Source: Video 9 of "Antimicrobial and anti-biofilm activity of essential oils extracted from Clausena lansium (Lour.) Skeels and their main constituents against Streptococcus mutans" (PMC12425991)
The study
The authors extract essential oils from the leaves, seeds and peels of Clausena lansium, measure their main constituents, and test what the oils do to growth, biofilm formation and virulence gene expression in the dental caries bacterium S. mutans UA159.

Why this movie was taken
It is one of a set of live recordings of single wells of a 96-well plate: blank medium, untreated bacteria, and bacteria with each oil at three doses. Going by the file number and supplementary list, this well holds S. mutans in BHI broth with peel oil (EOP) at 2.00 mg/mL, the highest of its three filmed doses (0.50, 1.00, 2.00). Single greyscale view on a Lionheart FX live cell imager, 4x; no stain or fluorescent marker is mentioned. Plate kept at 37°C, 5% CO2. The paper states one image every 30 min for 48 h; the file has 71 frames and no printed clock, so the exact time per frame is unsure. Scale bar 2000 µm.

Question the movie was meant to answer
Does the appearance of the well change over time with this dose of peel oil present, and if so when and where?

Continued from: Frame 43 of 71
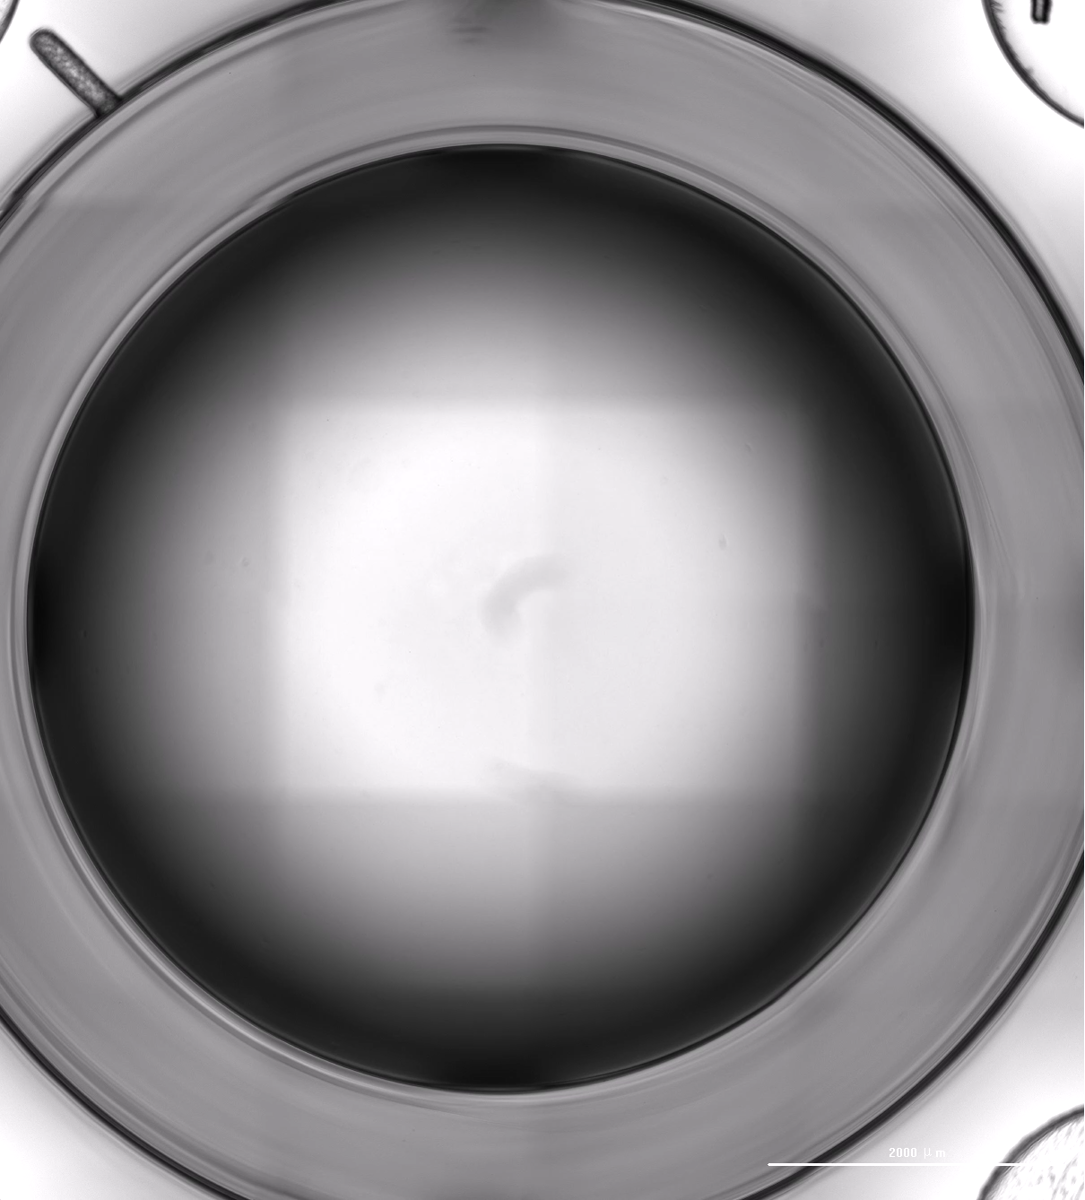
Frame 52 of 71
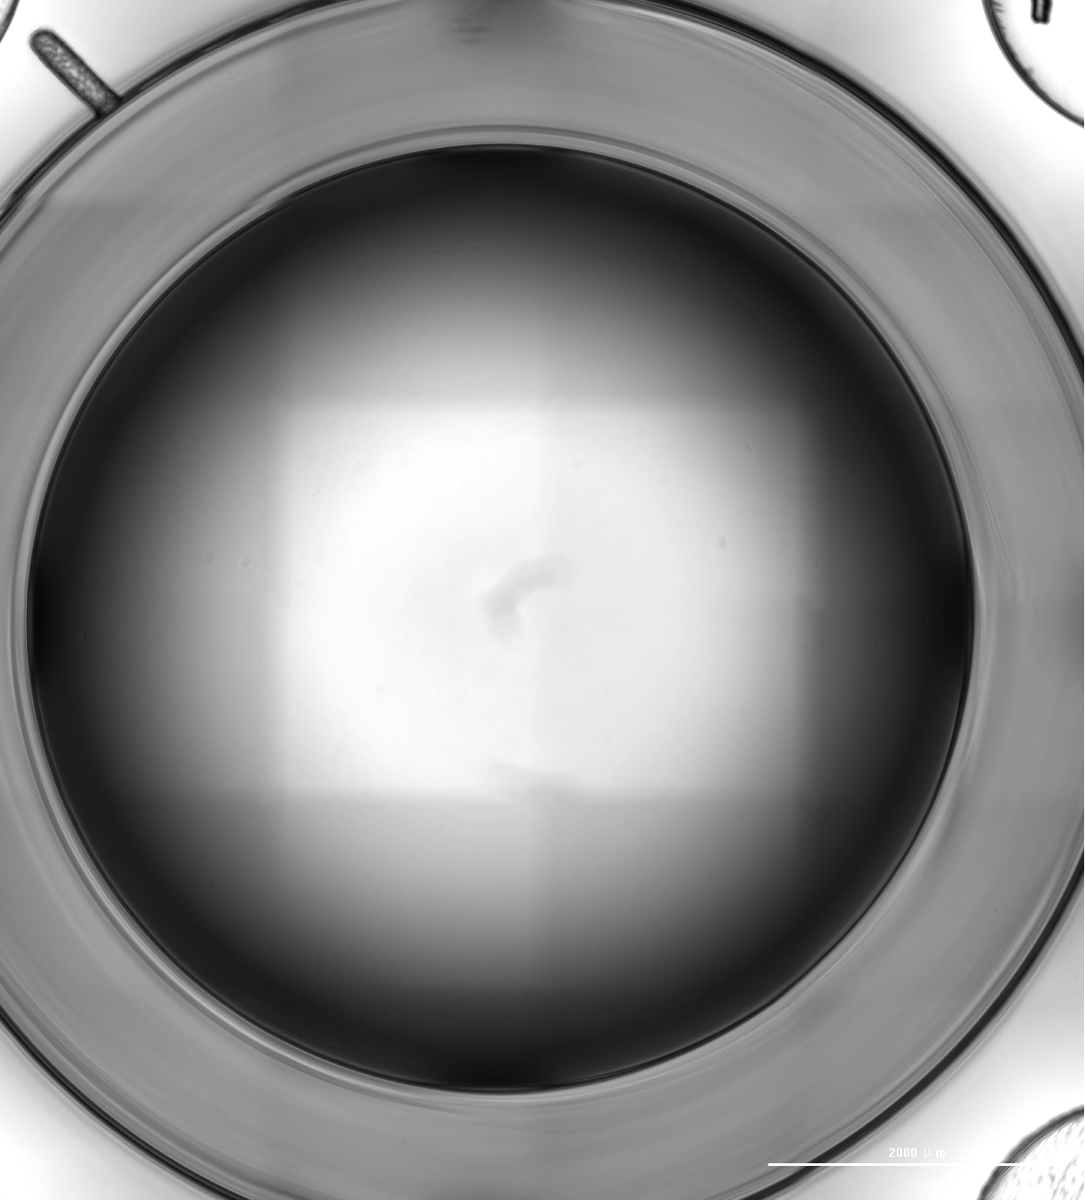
*S. mutans* still builds no visible film or clouding at about 25 h, or nearer 35 h if the file spans the full 48 h. The broth keeps brightening by a small, steady amount, so no late regrowth is detectable. In the untreated well, by contrast, a dense dark mat fills the floor and has just drawn back from one side, leaving a ragged edge; such a culture has probably exhausted much of its sugar and acidified the broth. If the cells here are stalled, BHI nutrients should remain largely unspent, making lasting membrane damage or death a likelier cause than starvation. That is inference, because the movie reports neither acid, sugar nor viability.

The paired specks and the speck opposite them persist essentially unchanged, with no sign of enlargement. Stationary debris or inactive clumps remain the simplest reading. The central shadow only reshapes slightly, again without spreading.

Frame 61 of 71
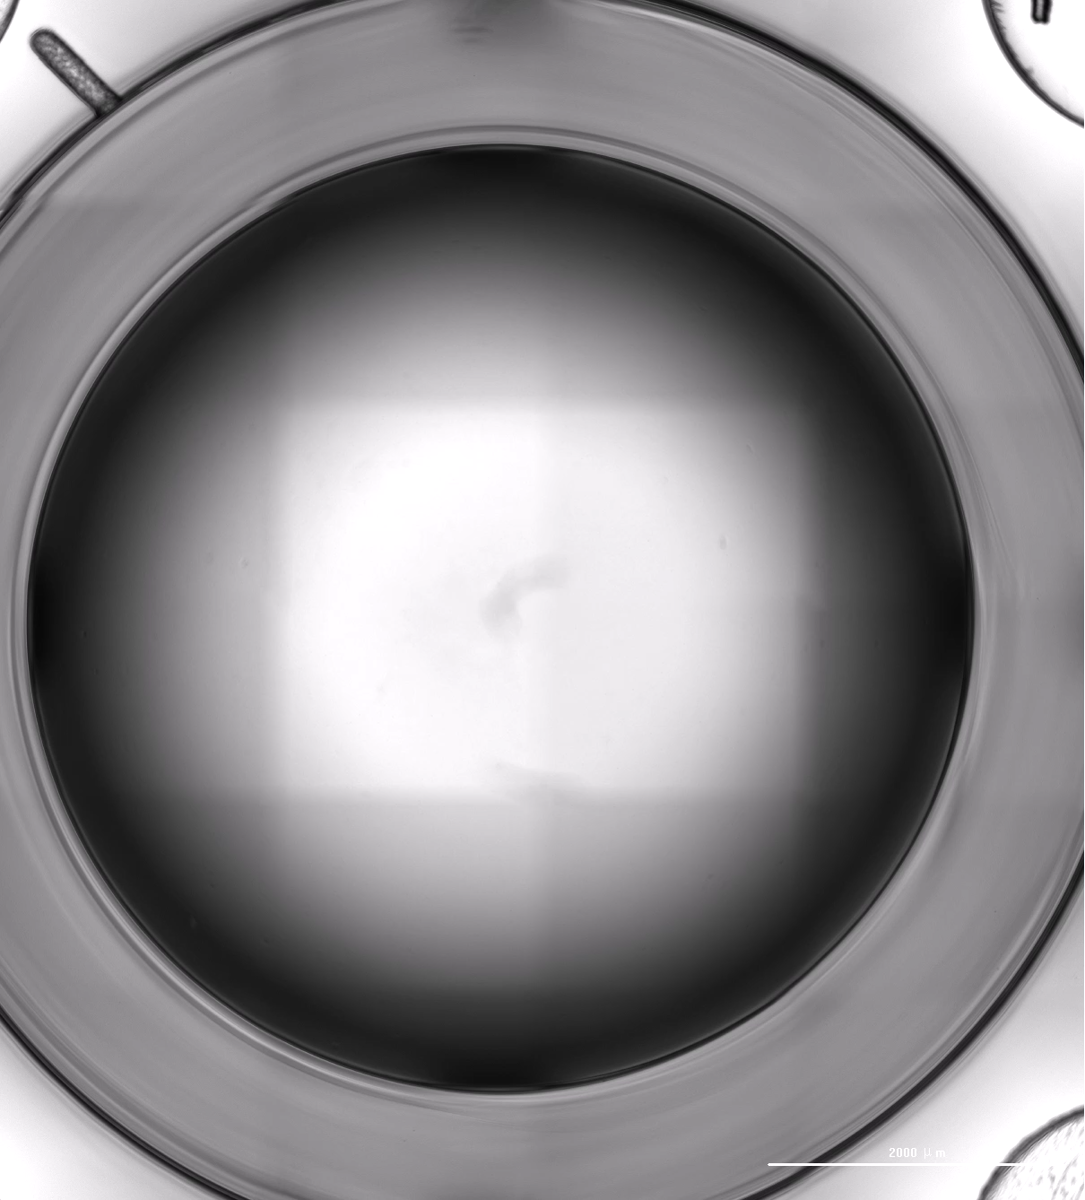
*S. mutans* still shows no visible film, clumps or clouding at about 29.5 h, or nearer 41 h if the file spans the full 48 h. The broth is marginally brighter again, and the fixed specks neither enlarge nor gain neighbours. Faint texture beside the central shadow comes and goes without spreading, so it is not a settling layer of cells.

This adds one point: no tolerant subpopulation has visibly grown out. At half this dose it has, with dark clumps now several hundred micrometres across scattered over the floor, so late outgrowth under peel oil does occur and would be recognisable here. Bacteria that repair their membranes, pump out terpenes or survive as dormant persisters could in principle restart once the oil weakens. Probably few or no cells survive able to divide, or enough oil remains to hold them back; a very few late starters would still be too small to see. Plating cells onto oil-free medium separates killing from arrest, and the supplement's MBC label for this dose suggests the authors found killing, but the movie itself cannot show it.

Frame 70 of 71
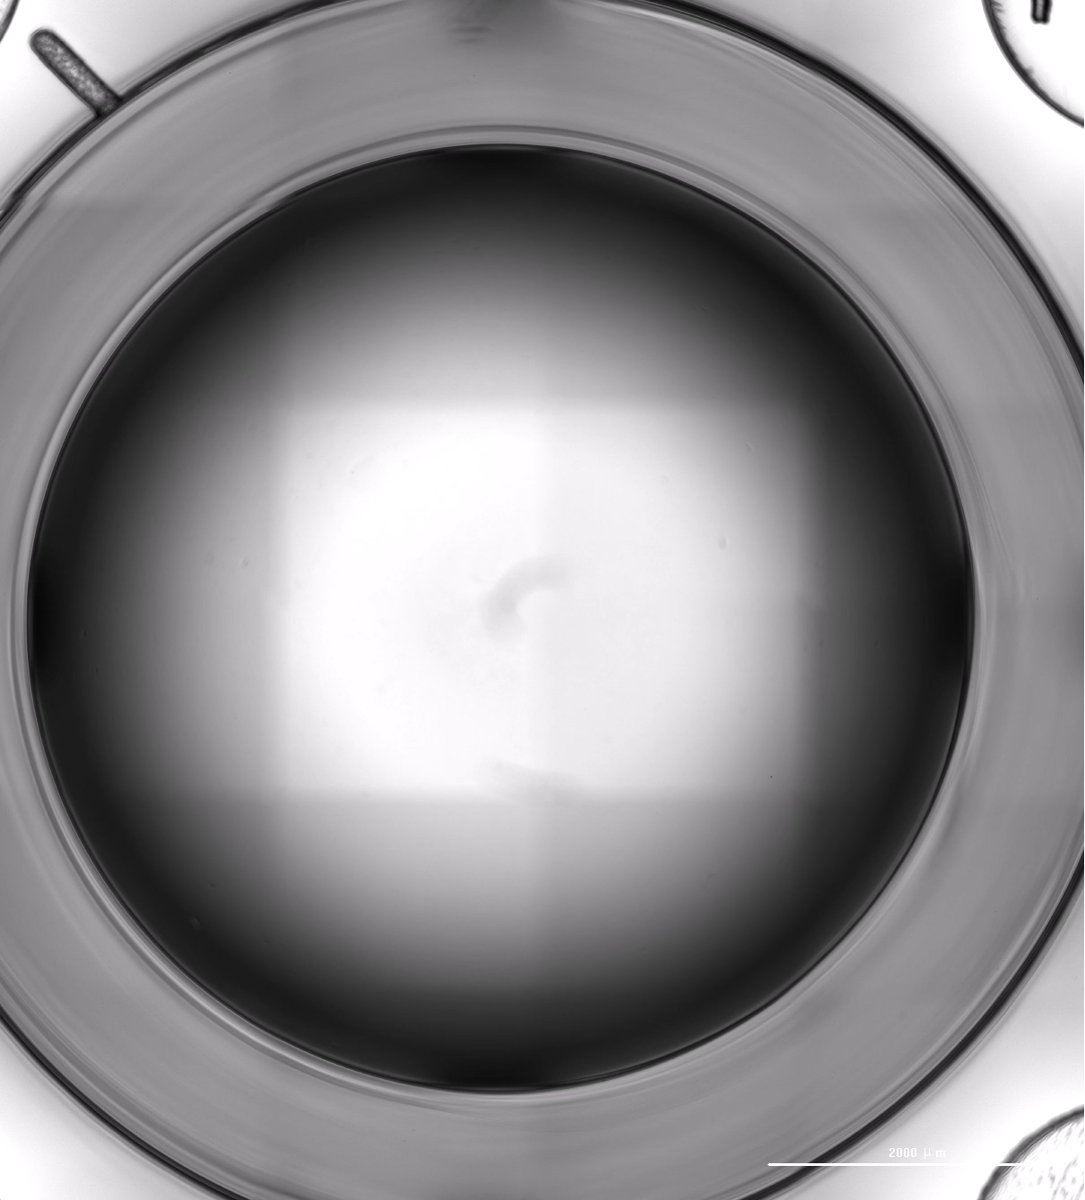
*S. mutans* nears the end of the recording without visible film, clumps or clouding, at about 33.5 h, or nearer 47 h if the file spans the full 48 h. The broth is about 20% brighter than at the start, its clearing now almost level, and the central shadow only reshapes slightly. Both paired specks and the speck opposite are still in place and no larger. A new pinpoint speck, absent one frame earlier, lies well out from the centre, which fits a passing particle better than a microcolony.

For this well, then, there is no detectable growth at any time or place outside the dark rim, where growth would be hard to see. The untreated and both lower-dose peel oil wells all grew, so the oil at this dose is the probable cause and lasting membrane damage a probable means. Each condition is one well, and death versus arrest and a thin, even cell layer remain unresolved.

Very rare survivors also cannot be excluded: from a handful of cells, clouding takes roughly 20 or more doublings, or about 36 h at the 1.8 h doubling time reported for UA159 in BHI (PMC8264796).

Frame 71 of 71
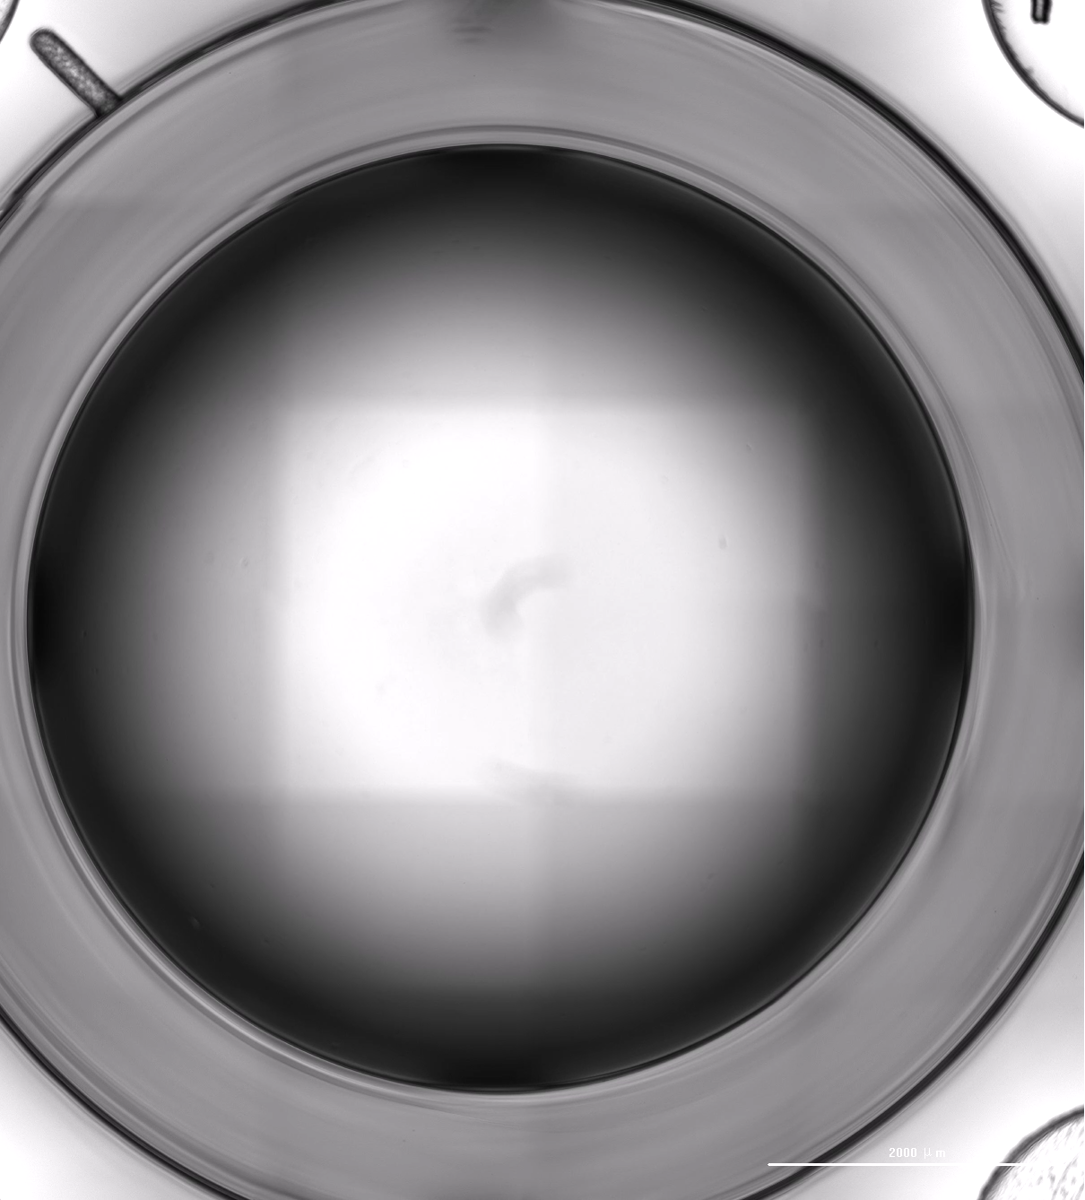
*S. mutans* shows no visible change over this last interval, and the recording closes at about 34 h, or 48 h if the file spans the full period, with no film, clumps or clouding. The broth is as clear as in the previous frame, so if living cells remain, they have not multiplied to a detectable density.

The pinpoint speck that had just appeared is already gone. An attached, dividing microcolony should have stayed and enlarged, so a passing particle is more likely. The longer-lasting specks on either side of the centre hold their places without spreading.

The companion wells make the oil the likely cause: untreated cells clouded their well within hours, a quarter of this dose let clumps spread across the floor, half of it let large clumps emerge late, and here nothing grew. That graded series fits peel oil keeping cells from dividing or killing them, probably through membrane damage. The movie alone cannot show which; plating onto oil-free medium would show whether any cells can still divide.

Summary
*S. mutans* in warm BHI would normally ferment sugar to lactic acid, divide, cloud the broth and attach as clumps or biofilm. Here, at the peel oil dose the supplement labels bactericidal (MBC), the bacteria formed no visible film, clumps or clouding over about 34 h at 30 min per image (two of the 71 frames are repeats), or 48 h if the file spans the full period. The untreated well had dimmed by about 15% at frame 5 and by more than 80% at frame 10, so lag explains at most the first hour or two, and no late regrowth followed through frame 71. Peel oil terpenes probably enter the membrane and make it leak, stalling or killing cells; the movie shows neither membranes nor viability.

The well did change in one way: the broth brightened steadily by about 20%, half of it by frame 14 and the rest ever more slowly to the end. Scattered, moving specks mostly disappeared by frame 5. A few fixed specks held their places throughout without enlarging, and the central shadow only reshaped, so neither behaved like a growing colony.

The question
The well's appearance changed, but not through detectable bacterial growth. The broth inside the dark rim brightened from the first frames onward, fastest early, and the early specks vanished by frame 5. Frames 25, 34, 61 and 71 show no spreading patch or clouding; the dark rim could hide growth there.

Companion wells give the absence of growth its meaning. The blank stayed clear. Untreated cells made their well nearly opaque by frame 16. At 0.50 mg/mL clumps spread from about frames 13–16, and at 1.00 mg/mL a few clumps grew slowly and became large after about frame 45. The graded series makes the oil the likely cause here, though each condition is a single well. Single cells, a thin even layer and very rare survivors are undetectable at 4x, and the movie itself does not separate killing from arrest.

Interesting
1. The broth clears while the plate plastic stays the same. The starting haze rises with peel oil dose and is missing from the untreated well, so oil emulsion merging, dissolving or evaporating is the likely cause. Cell lysis is unlikely, because the inoculum alone dims its well very little. A changing meniscus may add a small part: the blank's rim also darkens. Brightening is certain and its cause fairly likely; oil in BHI without bacteria, with absorbance readings, would test it.

2. The fine early specks vanish within about 2 h and rarely keep their place between frames. Oil droplets floating, merging or dispersing fit this, so the dose reaching cells could change early; focus drift is possible. Confidence is moderate. Higher-magnification imaging with a lipid dye, and terpene measurements over time, would test it.

3. Fixed specks are present from the first few frames and never enlarge; the clearest is about 50 to 60 µm across. They could be debris or attached, inactive clumps, perhaps holding dormant cells; debris is likelier. At half this dose clumps do grow out late. Confidence is low. DNA and viability staining, then replacing the broth with oil-free BHI, would show whether they contain cells that can recover.

